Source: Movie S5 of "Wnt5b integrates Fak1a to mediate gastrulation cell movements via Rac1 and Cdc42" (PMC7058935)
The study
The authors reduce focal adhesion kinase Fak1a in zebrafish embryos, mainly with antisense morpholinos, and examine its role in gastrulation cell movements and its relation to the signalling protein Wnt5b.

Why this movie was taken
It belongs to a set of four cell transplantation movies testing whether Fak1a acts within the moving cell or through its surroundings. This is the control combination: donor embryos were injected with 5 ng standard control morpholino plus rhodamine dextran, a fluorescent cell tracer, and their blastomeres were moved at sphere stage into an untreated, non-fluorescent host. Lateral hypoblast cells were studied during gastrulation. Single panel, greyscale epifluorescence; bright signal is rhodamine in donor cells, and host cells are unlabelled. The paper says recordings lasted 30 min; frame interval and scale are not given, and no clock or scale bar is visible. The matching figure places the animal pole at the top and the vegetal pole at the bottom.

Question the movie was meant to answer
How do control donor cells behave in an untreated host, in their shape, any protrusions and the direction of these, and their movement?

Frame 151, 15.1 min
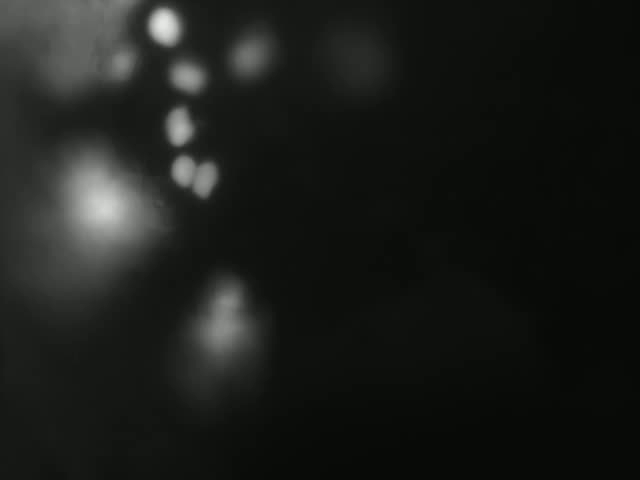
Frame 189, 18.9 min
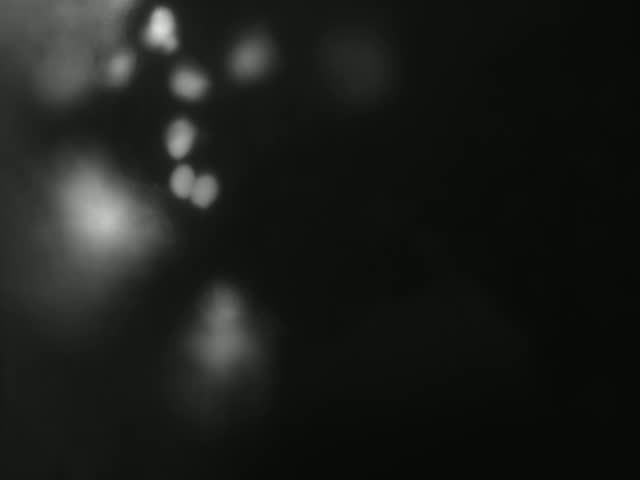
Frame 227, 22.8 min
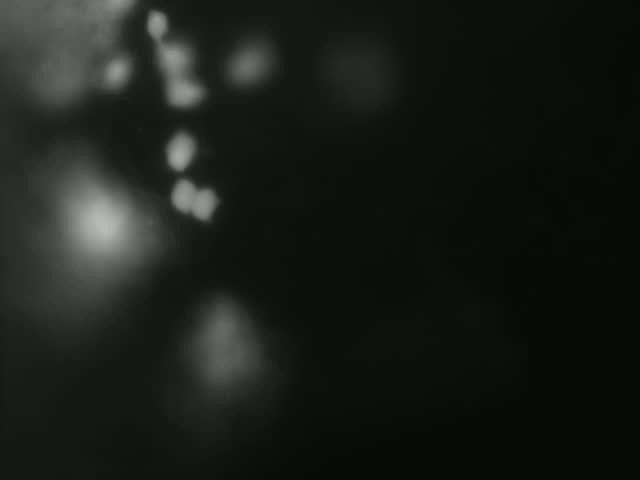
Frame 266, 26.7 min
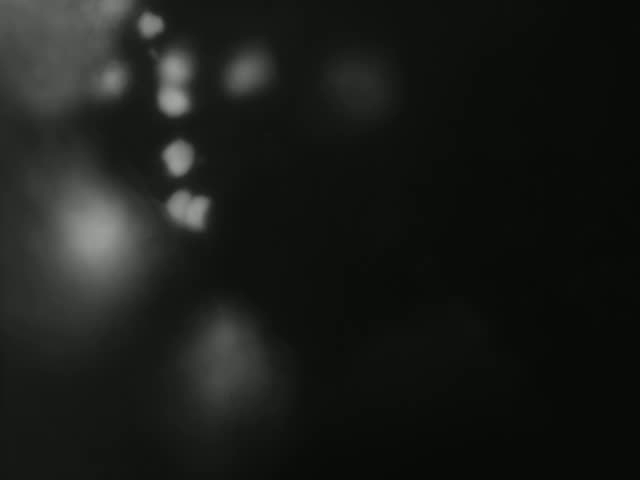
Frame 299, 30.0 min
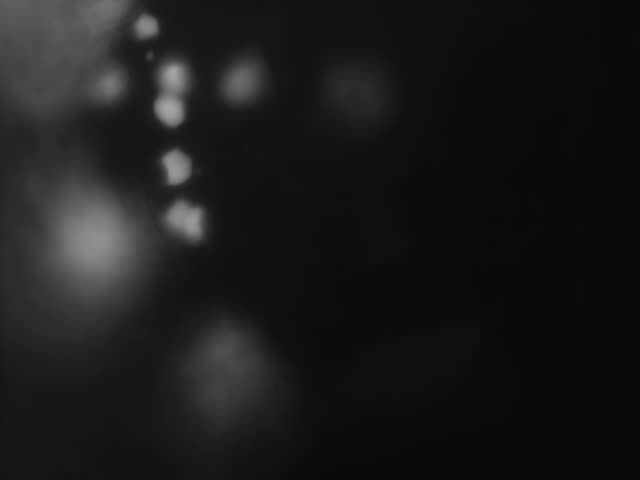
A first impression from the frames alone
One bright donor resolves into two very unequal bodies joined by a dye-filled strand. Seen: a smooth oval tapers, sends out a vegetal lobe by about 18.9 min, and becomes a small compact body plus a larger, softer body. A strand joins them until about 24 min. The lobe grows instead of retracting, so a simple bleb does not explain it. Division is possible, but I see no clear symmetric rounding or equatorial furrow first, the bodies differ in size and depth, and the small one keeps a minority of the tracer. Inference: the alternatives are two superimposed donors pulling a contact into a tether, an unequal or tilted division, or a cell squeezing out from under another. Each says something different about adhesion in a control cell.

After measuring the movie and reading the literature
Round donor cell splits into two unequal parts
In one zebrafish embryo, one rounded dye-filled donor pulled apart in about five to nine minutes into two bodies with roughly one third and two thirds of its dye, briefly joined by a strand; a lopsided cell division is the likeliest but unproven cause, and the film, labelled as a control, shows the field the paper's figure labels as Fak1a-depleted donor cells.

What is untested comes first. No nucleus, membrane or depth can be seen in this file, so whether the donor divided cannot be settled here, and everything about the split rests on 1 event in 1 movie, with 0 of 3 comparable movies showing another.

The event itself is real. The brightest donor near the animal pole is a smooth oval. It tapers from about frame 160, puts out a vegetal-right lobe, forms a waist at frames 192-209 and becomes two bodies by about frame 215. A dye-filled strand joins them until about 23 minutes; a faint speck remains at its place to the end. Dye is conserved within about 5%. The small body holds about a third of it, with estimates of 32-41% at usable thresholds, so the split is unequal but the exact ratio is soft.

What is it? A single ellipsoid fits the earlier oval to 2%, better than two other single donors and five touching or stacked pairs. Its peak is nearer the value for one sphere than for two overlapping ones, although that comparison takes the dye density partly from the donor itself and weakens if a neighbour's density is used. A waist and a thinning strand fit cytokinesis. Several measurements are neutral or adverse. The donor is round, contrary to the first reader, but cell 2 is equally round and does not split. Twice a neighbour's dye suits one cell about to divide or two cells together. The outline had already lengthened by frame 125. A blurred wing shrinks as the lobe fills. Two cells pressed flat together, perhaps sisters, therefore remain a serious rival at 35%, against 55% for a division in view.

A second finding changes the context. By eye, the files named S3, S4, S5 and S6 show the fields of Figure 6a, b, c and d, 4 of 4, while S7 and S8 are brightfield. The text cites S5-S8 for these panels. This movie thus matches MO>UT, not the control, and the donor is probably a fak1a morphant cell. Until the authors confirm the labels, no statement about a control cell is safe, and none about a Fak1a effect is supported.

The source passages and Figure 6 do not report the split. The nearest opened paper, PMC3102083, describes division bridges in the zebrafish gastrula, but epiblastic, longer-lived and not filled by dextran. What is left as new is one unequal split, of low interest until repeated with nuclear and membrane markers.

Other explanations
1. Two tightly pressed donors, possibly sisters of an earlier division, flattened into one near-spherical outline and then parting with a tether: 0.35. For: wing-to-lobe shift, twofold dye, early elongation, different focus. Against: no internal line or second outline seen before about frame 170; five other pairs fit one ellipsoid worse. Not excluded.
2. Two separate donors stacked in depth without flattening: 0.05. Against: peak brightness and fit, with the limits above. S4 has such a stack, seen as a sharp cell over a blurred disc.
3. Fragmentation or loss of an enucleate piece: 0.05. For: unequal parts, speck. Against: the piece holds about a third of the dye and stays compact, changing outline, to the end.
4. Bleb as the whole account: rejected; the lobe never retracts.
5. Focus, bleaching or splicing: rejected as the cause. No abrupt frame jump, dye conserved. Focus does differ between the two bodies and affects their apparent size.

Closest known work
PMC3102083 (opened), nearest: zebrafish gastrula cells stay joined by bridges made when daughters move apart after division. Same: a strand between separating bodies. Differs: mostly made before gastrulation, in epiblast and not hypoblast, thin, not filled by rhodamine dextran; here the strand holds dye and is lost within minutes. Left as new: only the roughly 1:2 split of one donor, seen once.
PMC8034978 (opened): division bridges and abscission in the surface layer of the zebrafish gastrula; failed abscission gives uneven cell sizes. Different layer and cause.
PMC7335183 (opened): animal-vegetal oriented divisions in dorsal epiblast; orientation, not size.
PMC4949487 (abstract only): focal adhesions shape the cleavage furrow in HeLa cells.
PMC7058935 (source, opened): does not report the event.

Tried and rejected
Stacked-sphere simulation: pair predicted too bright, but partly circular. Image superposition: 10-12% residual, weak because shapes and focus change. Bleb; splice or focus jump. Scan of S3, S4, S6: no clear split. My earlier claim that the donor was the roundest is withdrawn: cell 2 is as round. Edge sharpness of the large body was cut from the output, so its blur is judged by eye. Ten literature searches gave no direct match.

